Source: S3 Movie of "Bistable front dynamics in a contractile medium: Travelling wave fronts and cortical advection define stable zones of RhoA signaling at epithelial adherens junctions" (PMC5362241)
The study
The authors combine a mathematical model with live imaging of confluent human MCF-7 mammary epithelial cells to ask how the spatial distribution of active RhoA at apical adherens junctions is determined, and what actomyosin contractility does in it.

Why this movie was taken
It is one of the contractility-inhibition experiments, here in cells depleted by siRNA of p190B RhoGAP, a protein that inactivates RhoA. The cells express GFP-AHPH (shown in white), a location biosensor from the anillin C-terminus that binds GTP-loaded RhoA, so its localisation reports where active RhoA is. Only cells expressing the reporter are visible; dark areas need not be empty. The ROCK inhibitor Y-27632, used to block myosin II contractility, was added at 3 min (final 60 µM). Spinning-disc confocal, single panel, one image per min, printed clock 0 to 199 min. The methods give 0.211 µm per pixel for acquisition; no scale bar is visible.

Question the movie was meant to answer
When contractility is inhibited in cells lacking p190B RhoGAP, what happens over time to the distribution and intensity of active RhoA at and around the junctions?

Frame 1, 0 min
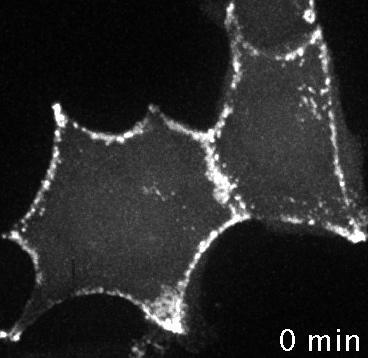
These MCF-7 cells belong to a confluent sheet, joined by apical adherens junctions where cadherin adhesion meets a contractile actomyosin cortex. There, GEFs load RhoA with GTP and GAPs such as p190B switch it off; active RhoA recruits ROCK, which activates myosin II and so generates junctional tension. Earlier work in epithelia suggests that myosin II feeds back, anchoring ROCK1 at the junction so that it opposes Rnd3-dependent recruitment of p190B. With p190B depleted, the experiment asks whether junctional RhoA still depends on contractility once this route to inactivation is weakened.

Y-27632 has not yet been added, and the cells hold active RhoA mainly at their borders: AHPH forms a beaded, nearly continuous band there, over a dim cytoplasmic pool that probably includes unbound sensor. The beads suggest that RhoA signalling is clustered along the junction. Signal is strongest at several vertices and along the contact between the two main reporter cells, where both cells contribute sensor and membrane may overlap. A few medial clusters show that some signal lies away from junctions. The borders bow inward between pointed vertices, consistent with tension, though neighbours, probably present but unlabelled, also shape them.

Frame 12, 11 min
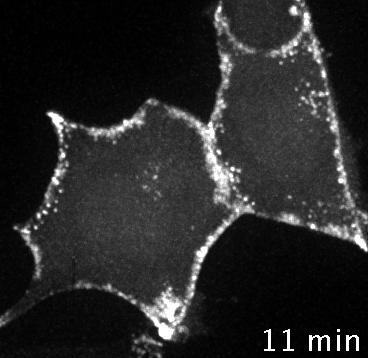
Eight minutes after Y-27632, the cells have begun to change shape but still hold active RhoA at their junctions. Some borders relax, as expected when ROCK no longer sustains myosin II: the lower edge of the right-hand reporter cell goes from bowed to nearly straight, and the blunt upper vertex of its partner opens out. Other borders stay concave or bow more, so tension is probably being lost unevenly, with unseen neighbours also pulling or pushing.

AHPH stays bright, and along the right-hand cell's outer border its band becomes about a third wider and looser; the left border has barely widened. The few puncta present from the start just inside the left border and beside the shared contact become more numerous, and the medial clusters spread into scattered dots. RhoA clusters may be less tightly confined once actomyosin tension falls; vesicles carrying sensor, or junctions tilting in the optical section, could look similar. Because ROCK acts downstream of RhoA, its inhibition need not lower RhoA-GTP directly. Persistence at this stage says little about p190B: in a companion movie, cells that still have p190B also keep and widen their bands within minutes of the same drug.

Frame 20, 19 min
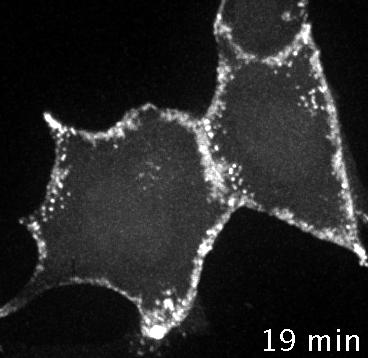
About 16 min into ROCK inhibition, the cells are still relaxing gradually while keeping RhoA active at their borders. The left-hand cell's sharp lower vertex spreads into a blunt lobe, its small left vertex draws in, and the top cell's rounded border pushes further into the cell below. This fits a shifting balance of tension across the sheet, to which unseen neighbours probably contribute.

The AHPH zone keeps loosening: the right-hand cell's outer border has become a band about twice its starting width, with about twice the signal summed across it. Puncta along the left border extend further inward, and the dense patch at the lower vertex separates into dots. Averaged over all borders, AHPH above the cytoplasmic level is about a quarter higher than before the drug, so active RhoA at and near the junctions is spreading with a modest gain rather than simply thinning out, though tilting junctions could bring more membrane into view. Puncta beside the shared contact largely keep their arrangement for minutes, which favours slow-moving or anchored cortical clusters over rapidly trafficking vesicles, without excluding docked ones.

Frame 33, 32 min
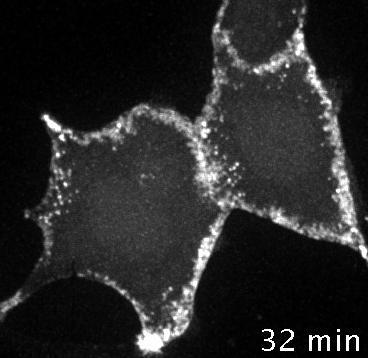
About 29 min into ROCK inhibition, the cells still hold abundant active RhoA at their borders but keep it less tightly confined. The right-hand cell's outer border and the shared contact remain broad and granular, and puncta persist inside the left border. Border AHPH holds the level it had gained, and is now shared more evenly along and beside the junctions than before the drug. This does not require loss of p190B: p190B-replete cells in a companion movie also carry broadened bands after about 26 min in the drug. What confines the zone therefore seems to be contractility itself in both conditions.

The clusters have different lifetimes. A group of puncta near the right-hand cell's outer border persists to 26 min, closing on the junction, then mostly disappears by 28 min; it may have merged with the border, lost RhoA-GTP or left the focal plane. Puncta beside the shared contact remain, so any anchoring is local and reversible. AHPH also concentrates at the left-hand cell's lower vertex, perhaps through renewed RhoA activation or membrane folding as that corner narrows.

Remodelling stays uneven: the left-hand cell's notched upper border rounds into a dome while its lower border bows further inward, probably with neighbours pushing or pulling.

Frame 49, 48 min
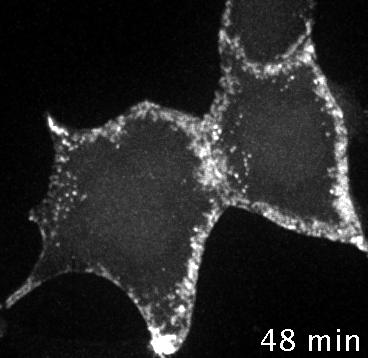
About 45 min into ROCK inhibition, the cells still hold abundant active RhoA at their borders, but its distribution is diverging between junctions. Along the shared contact, AHPH spreads into a broad granular zone, and the right-hand cell's outer border stays bright and thick. In the left-hand cell, the left border loses its continuous edge and its puncta scatter inward, while parts of the lower border remain thin and dim. RhoA activation, residual inactivation or cortical anchoring may therefore differ locally, although junction tilt could also contribute.

Puncta beside the shared contact thin out into a sparse row by about 40 min, then largely hold that arrangement. Such coordinated, slow movement fits attachment to a common cortex or membrane edge.

The right-hand cell's outer border now bulges outward, as expected if it pulls in less strongly. The left-hand cell's dome becomes a peak with straighter flanks, so relaxation is not simply rounding the cells. At the top cell's junction, a thin line separates from the granular band by 45 min, perhaps exposing two membranes.

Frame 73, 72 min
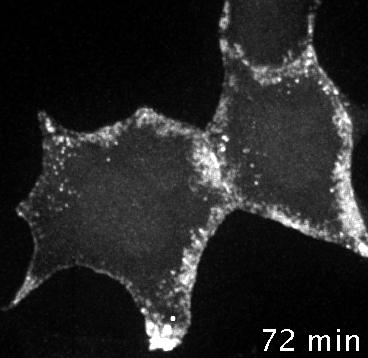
About 69 min into ROCK inhibition, the cells still maintain abundant active RhoA, so its persistence no longer looks like just an early delay, although the average at the borders has slipped back from its early gain. Local patterns keep diverging: AHPH remains dense along the right-hand cell's outer border but weakens along its upper-left border, while the left-hand cell's lower-left borders stay thin and dim. Local RhoA activation, or residual inactivation by other GAPs, probably differs between these borders; in Caco-2 epithelia, SRGAP1 also restrains junctional RhoA (PMC5629210).

At the shared contact, a fine line emerges by about 54 min and comes and goes from then on, with most of the broad AHPH zone on the left-hand cell's side. The line may mark the junction itself, with active RhoA spread across adjacent cortex, though a tilted contact could look similar. The right-hand cell's row of puncta thins further, yet a bright cluster at the contact's upper end persists throughout, favouring local stabilisation.

The left-hand cell's small left vertex, which had drawn in earlier, now pushes outward, so remodelling is not one-way relaxation. The separate line at the top cell's junction is lost within minutes, weakening the idea of a lasting membrane separation there.

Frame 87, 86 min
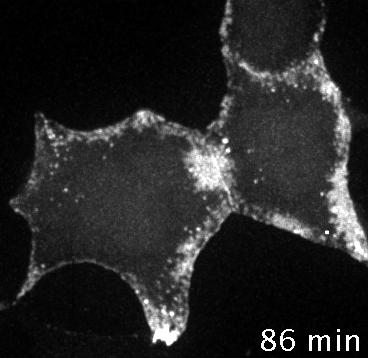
About 83 min into ROCK inhibition, the cells are building up active RhoA in local zones beside their junctions. In the left-hand cell, AHPH beside the shared contact forms an elongated patch until about 81 min, then becomes rounder and brighter within three minutes. This suggests a local burst of RhoA activation, perhaps with a shortage of inactivation; folded or overlapping membrane could also concentrate the sensor. A fine line still runs along the contact's lower part, supporting a retained junction with active RhoA in the adjoining cortex.

The right-hand cell's outer border widens inward at its lower end, while the left-hand cell's lower vertex narrows and its brightest AHPH region shrinks. Active RhoA is therefore being redistributed rather than rising everywhere. The contact's upper cluster persists, whereas the nearby medial puncta fade in place, so their lifetimes differ.

The top cell widens and its rounded border pushes further down, consistent with continuing force rebalancing.

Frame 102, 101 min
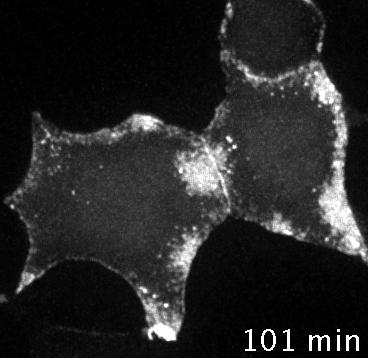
About 98 min into ROCK inhibition, the cells are gathering active RhoA into discrete patches beside their junctions. The right-hand cell's long outer AHPH band resolves by about 94 min into dense upper and lower zones joined by a thinner strip, while the elongated zone on its lower border contracts into a compact patch. The left-hand cell forms a similar patch on its lower-right border. Local positive feedback, or uneven RhoA inactivation, could produce such zones with reduced contractility; membrane folding remains possible.

At the shared contact, the fine line runs the height of the AHPH zone by 92 min and becomes sharp by 98 min. It now passes between a large patch in the left-hand cell and a smaller one in the right-hand cell, strengthening the view that the junction persists while RhoA is active in the adjoining cortex. The top cell's lower junction changes in the same way: its broad granular band clears to a smooth thin line, as if active RhoA is leaving the cortex beside it.

The shared contact's bright upper cluster separates into puncta on the right-hand cell's side of its line, so it is better placed beside the junction than on it. That cell's upper-left border keeps dimming, again arguing against a uniform RhoA rise.

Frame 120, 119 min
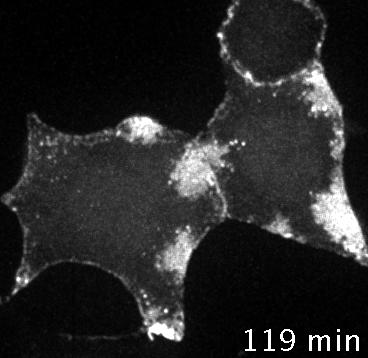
By about 116 min into ROCK inhibition, the cells have packed more of their active RhoA into dense zones while the borders between them empty. In the left-hand cell, AHPH gathers into a compact mass on the dome, nearly doubling its area, as the adjoining upper border thins, and its lower-right patch broadens inward. The right-hand cell's lower outer patch also thickens inward while the strip above it breaks into beads. The large zones mostly grow together, so the losers are mainly the borders, not one another. Self-reinforcing RhoA zones may be drawing on RhoA or its activators from nearby cortex, though independent local inactivation would look similar. The cytoplasmic AHPH level hardly changes, so a shortage of free sensor is not evident. One small zone does lose: the patch on the right-hand cell's lower border shrinks by 119 min.

At the shared contact, the line's upper part is lost among the flanking patches from about 113 min, while its lower part persists and curves. The junction there is probably obscured or tilted rather than dissolved. The bright puncta beside it survive and drift into a short row, still favouring slow, cortex-attached clusters.

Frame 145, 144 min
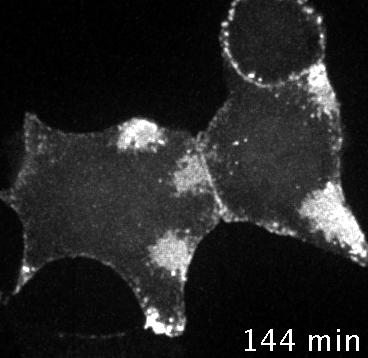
By about 141 min into ROCK inhibition, the cells are enlarging some dense RhoA zones while others fade, which supports competition within each cell, although independent local inactivation could look similar. In the left-hand cell, the dome patch and the rounded lower-right patch each spread by more than a third, while the patch beside the shared contact dims and loses about a third of its area. The right-hand cell's large lower outer patch also expands, but its signal beside the contact disperses and the patch on its lower border flattens into a beaded strip.

The shared contact straightens and becomes sharp along most of its length by 127 min, supporting the view that the junction had been obscured, not dissolved. Straightening suggests residual tension or a pull from its ends, and the line outlasts the fading flanking zones.

The top cell's outline becomes nearly circular and studded with beads from about 132 min. At its lower junction the beads lie on the top cell's side of a thin line that remains continuous, so RhoA is clustering in the cortex beside the junction, or on vesicles there, rather than breaking up the junctional band itself. Two of the three medial puncta outlast the neighbouring patch, so they do not depend on it.

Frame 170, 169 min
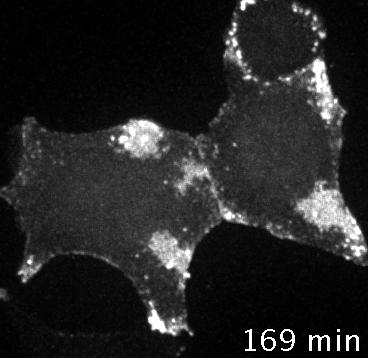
About 166 min into ROCK inhibition, the cells still hold active RhoA in the established zones, but these are shrinking more than growing. In the left-hand cell, AHPH beside the shared contact breaks into ragged strands and covers only about half its earlier area, and the lower-right patch narrows toward its border, while the dome patch stays dense and still enlarges slightly. The right-hand cell's large lower patch also shrinks and its outer tip becomes beaded, so even a "winner" can weaken. That tempers the competition idea: local inactivation by other GAPs, or loss of activators, probably limits each zone, and bleaching may contribute.

The shared contact's line stays sharp to about 152 min, then its upper part becomes granular, while AHPH at its lower end builds into a bright cluster that is distinct by about 158 min. RhoA may be reactivating there, or membrane folding as the contact adjusts.

The medial puncta are lost one by one almost in place, leaving a single one, so each seems to stay anchored until its signal goes. The top cell's beads become larger and more separate as its rounded outline narrows and the line at its lower junction fades, so clustering there advances while the junctional signal declines.

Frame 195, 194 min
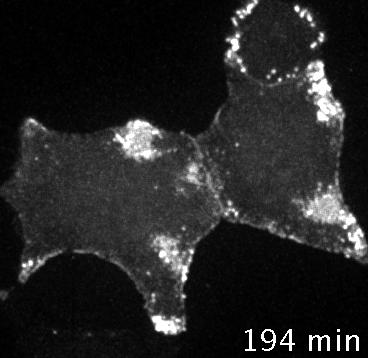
About 191 min into ROCK inhibition, the cells still hold active RhoA but are dividing it between coarse clusters and thin, smoother borders. The left-hand cell's lower-right patch dims into separate puncta, and the right-hand cell's large lower patch keeps shrinking while its tip breaks into bright grains. That cell's upper outer band stays strong but clumps, and the left-hand cell's lower vertex gathers AHPH into a compact cap. Local clustering and inactivation could both contribute, as could membrane folding.

At the top cell's junction, a faint fine line is still discernible, with the beads clearly separated on the top cell's side of it; they may be cortical RhoA clusters or vesicles. The shared contact repeats this: its line sharpens by 177–182 min, and the cluster at its lower end resolves into puncta mainly on the right-hand cell's side. By 194 min the line is more granular again.

The right-hand cell's dim upper-left border changes from a beaded, partly doubled strip to a single smooth line from about 186 min. It becomes narrower without a clear rise in brightness, so membrane turning edge-on is likelier than renewed RhoA activation.

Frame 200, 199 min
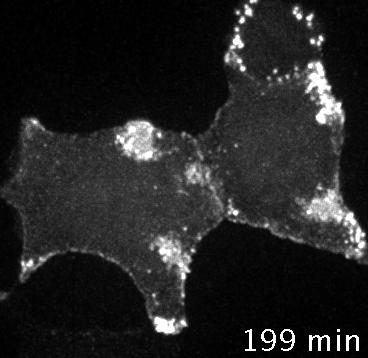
About 196 min into ROCK inhibition, the cells change little over these last minutes, and active RhoA remains abundant but is held mostly in separate clusters. The top cell's beads along its sides stay as spaced dots. At its lower junction the fine line becomes faint and broken while the beads hold their places, so the clusters do not depend on a visible junctional band. Patches on the left-hand cell's dome and both cells' lower sides persist, and the smooth line on the right-hand cell's upper-left border remains.

Across the movie, blocking ROCK reorganises RhoA from near-continuous junctional bands into patches and puncta, many in adjoining cortex, without abolishing it. Total AHPH above the cytoplasmic level ends close to where it began, but border AHPH ends about a third lower and more unevenly shared. Losing p190B is not needed for this kind of change. In a companion movie, p190B-replete cells given the same drug also broaden their bands, clear a shared junction and gather AHPH into broad corner zones while keeping most of their total signal. Untreated cells keep narrow bands for two hours, and bands narrow again after the drug is washed out, which points to contractility as the confining influence. Whether p190B loss makes the late patches denser or longer-lived needs matched, quantified cells.

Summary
These MCF-7 cells load RhoA with GTP at their adherens junctions, where it drives ROCK and myosin II. In earlier work, contractility fed back to keep p190B away from the junction (PMC5629210). Before Y-27632, the p190B-depleted cells held active RhoA in narrow, beaded border bands, with a few medial clusters (0 min). After ROCK inhibition at 3 min, many bands broadened, the right-hand cell's outer band to about twice its width by 19 min, and puncta spread inward while the borders changed shape unevenly (11–32 min). Active RhoA then diverged between borders (48–72 min) and gathered into dense zones beside the shared contact and outer borders (86–119 min). By 144 min some patches had enlarged and others faded while many borders had dimmed. Most patches later shrank or broke into puncta, but the dome patch and several others remained at 199 min. Early broadening fits weaker actomyosin confinement. The later patches may reflect local RhoA activation, uneven inactivation by other GAPs, or folded membrane concentrating the sensor.

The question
The movie answers this largely for distribution and partly for intensity. Narrow junctional bands (0 min) became broader, looser zones (32 min), then dense patches extending into the adjoining cortex (86 and 144 min), and finally patches, puncta and dim borders (199 min). AHPH above the cytoplasmic level, averaged over the border zone, rose by about a quarter by 19–32 min and ended about a third below its start; the total over the cells rose by roughly a fifth at 119 min and ended near its start. Active RhoA was therefore redistributed more than gained or lost, though saturated pixels, bleaching and membrane overlap limit these figures. Companion movies show that p190B-replete cells given the same drug also broaden their bands, largely clear a shared junction by 59 min, and form broad corner zones with total signal kept, whereas untreated cells keep narrow bands. Loss of confinement thus follows ROCK inhibition and does not need p190B loss. The patches here look denser, but one field per condition cannot show that p190B loss caused this.

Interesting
1. In the left-hand cell, compact RhoA patches coexist with depleted borders (144 min). Its zones first grew together (101–119 min), then the dome and lower-right patches enlarged as the contact patch shrank. RhoA may have high and low local states, or its zones may compete for activators. Confidence in the pattern is high; in the mechanism, low. Local optogenetic RhoA activation, with a membrane marker, would test whether patches sustain themselves and drain others.

2. At the shared contact, a fine line appears by about 54 min and is repeatedly obscured and recovered while flanking patches grow and fade (86–144 min), then becomes granular (199 min). Adhesion may outlast a dense RhoA zone, although overlapping membranes could create the line. Confidence is moderate. E-cadherin imaging in z-stacks and laser ablation would test adhesion and tension.

3. The top cell becomes nearly circular and gains beads on its own side of a continuous junctional line (144 min), then carries separate bright dots as that line fades (199 min). These could be coarsened cortical RhoA clusters, endosomes or small blebs, perhaps in a stressed cell. Confidence in their identity is low. A RhoA-binding-deficient AHPH, endosome and membrane markers, and a viability dye would distinguish these.

